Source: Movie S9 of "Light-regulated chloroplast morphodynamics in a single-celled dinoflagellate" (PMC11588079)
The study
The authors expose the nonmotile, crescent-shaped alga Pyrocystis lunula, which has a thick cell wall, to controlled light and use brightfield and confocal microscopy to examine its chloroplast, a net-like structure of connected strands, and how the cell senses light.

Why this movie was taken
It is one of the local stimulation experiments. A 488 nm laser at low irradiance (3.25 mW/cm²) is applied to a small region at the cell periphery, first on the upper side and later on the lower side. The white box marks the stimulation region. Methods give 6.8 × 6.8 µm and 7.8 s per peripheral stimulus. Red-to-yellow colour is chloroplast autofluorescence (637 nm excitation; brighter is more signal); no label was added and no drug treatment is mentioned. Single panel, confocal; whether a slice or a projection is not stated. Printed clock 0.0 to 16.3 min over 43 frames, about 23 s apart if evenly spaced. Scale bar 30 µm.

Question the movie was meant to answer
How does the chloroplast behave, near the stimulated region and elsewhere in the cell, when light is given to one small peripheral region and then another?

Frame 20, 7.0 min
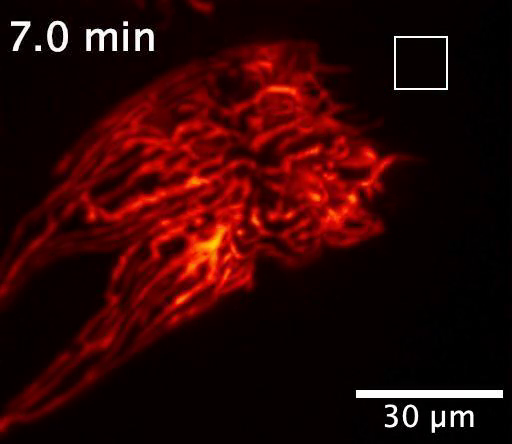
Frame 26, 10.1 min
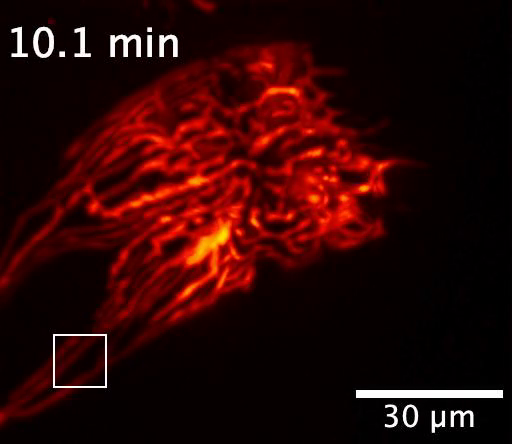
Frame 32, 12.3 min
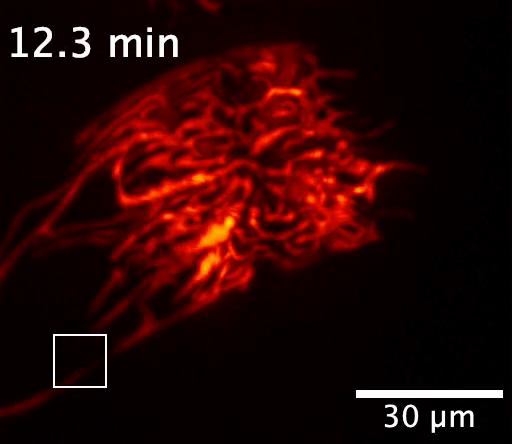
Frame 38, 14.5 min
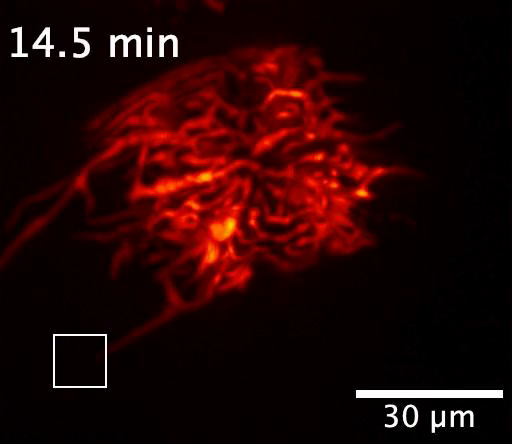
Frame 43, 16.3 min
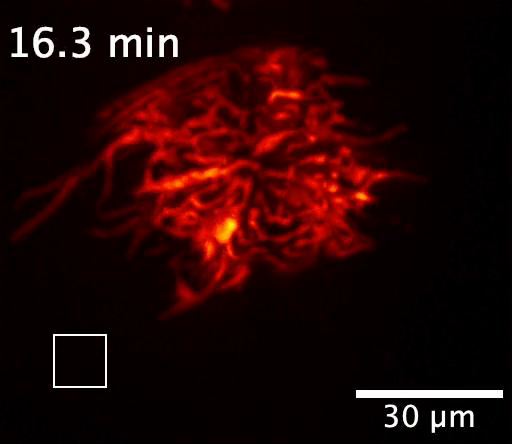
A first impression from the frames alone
Outer plastid slides inward along a thinned strand before any free end appears. Seen: at 12.3 min only a faint stretch links the retreating junction to brighter plastid beyond the patch. The brighter plastid then moves centreward on the same line and closes the gap by about 13.7 min. The outer end is seen only from 13.4 min and then runs about 20 µm in 1.1 min, much faster than the junction at roughly 3 µm/min. Inference: a strand stretched between two points should thin in its middle, but inward sliding of the outer material at higher speed suggests either flow along a persistent track or membrane tube, or elastic recoil after an anchor failed out of view. The two give different force mechanisms for the chloroplast.

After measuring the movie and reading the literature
Outer chloroplast pieces catch up along one line
In two of five movies of this alga, one outer piece of the net-like chloroplast became almost separated while the chloroplast pulled inward, then moved inward along the same line at steady speed until it met the rest; what moved it was not tested.

The tests that would settle the mechanism, bleach marks on a strand, labelled tracks and inhibitors, are absent from these movies. What follows is a motion seen in two events, with an inferred cause.

After blue light on the lower arm, the chloroplast strand along the cell's concave edge withdraws unevenly. From 11.2 min (frame 29) a bulb-ended inner piece draws away from the strand beyond it and leaves a dim stretch. That stretch travels inward at about 8.6 µm/min and has largely filled by 13.7 min. A faint link across it is clear in three of the seven frames tested. The first reader's observation is real, but starts three frames earlier, and the thin site moves with the material.

The outer end enters view at 13.4 min, moves at 17.4-18.1 µm/min for four intervals and then drops to 2-8 µm/min. Constant speed with a break fits better than an exponential (rms 0.27 against 0.95 µm). The tail brightens by at most 29% while shortening. This argues against simple recoil, but the end was out of the field before, so an unseen release is not excluded. Against plain sliding, speeds are graded: junction slowest, outer end fastest.

Movie S10, another cell lit at its centre, has one similar case. A piece with a free outer end moves inward at 11.3, 12.2 and 12.0 µm/min and meets the main mass. Its length and signal are nearly kept from frame 7 to 8, but over frames 6 to 9 length falls from 17.8 to 10.3 µm and signal by half, partly because it detaches and merges. It is separate at the lowest threshold, so no link is shown there. S4, S5 and S8 gave no clear case: 2 of 5 movies in all.

I favour inward transport along a fixed line (about 55%), over distributed contraction (25%), recoil (12%) and a focus effect (8%).

The source paper already reports strands following their original paths, flow of material, ballistic outer nodes up to 30-45 µm/min and a need for actin; its Fig. 4 gives only stills and area curves. Outer pieces catching up are not described in what I read. Stromule retraction in plants is the nearest parallel elsewhere. S9 speeds are uncertain by up to 1.6 times, because its box is 10.8 µm by the printed bar and 6.8 µm in Methods.

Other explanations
1. Active contraction of a continuous strand, speed proportional to distance, as in the paper's Fig. 3H: ~25%. For: graded speeds in S9; S10 piece shortens over frames 6-9. Against: the S9 tip and S10 piece do not slow as they near the centre; weak brightening of the S9 tail.
2. Elastic recoil after an anchor failed out of view: ~12%. For: fast end appearing at the field edge; release time unseen. Against: constant speed, exponential fit worse (0.95 vs 0.27 µm), leading material moving before the end was in view; in S10 the outer end was in view and already free.
3. Focus or projection artefact, the missing stretch lying out of plane: ~8%. For: slice or projection is not stated for S9, and the S10 display is clipped to black. Against: the gap moves steadily along the wall line, and S10 has a similar case.
4. Overlapping strands: true in part at frames 28-31, where several run side by side. It may explain how the gap opens, not the later catching up.
5. Splice, drift, duplicate frames: rejected. The only jump is the 7.7-9.0 min clock gap at frames 22-23.

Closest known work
Nearest: PMC11588079 (source paper, opened). Same: cells, inward motion along the strand's own path, flow of material, speeds that include ours. Differs: describes a connected, elastic-like network. Left as new: in 2 events an outer piece, nearly separated, catches up at steady speed.
PMC10726010 (opened, passages): plant stromules retract quickly when their ER contact breaks. Same: plastid tubule withdrawing after losing an outer hold. Differs: small plant plastids, no outer body catching up, no light trigger.
PMC5815851 (abstract only): stromules extend along microtubules with actin anchors. Differs in organism, direction and trigger.
The paper's ref. 45 on Pyrocystis cytoskeleton and chloroplast movement was not read and may contain similar observations.

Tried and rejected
Exponential recoil fit to the S9 tip (worse). Cross-correlation inside the outer piece: found the visible tip (6.6 µm/frame, r 0.97-1.0) but gave incoherent shifts in mid-tail in frames 35-38, so the decisive uniform-versus-graded test inside the piece could not be made. First-arm tip tracking failed because the box and frame edge held the values. A link in S10, claimed in my first version from a path profile, is withdrawn: that profile took the maximum over ±3 px, and segmentation leaves the piece separate at a threshold of 20 in frames 7-8. The S8 faint thread was not counted, because display gain changes. S4 and S5 gave no clear case. Searches gave nothing nearer.

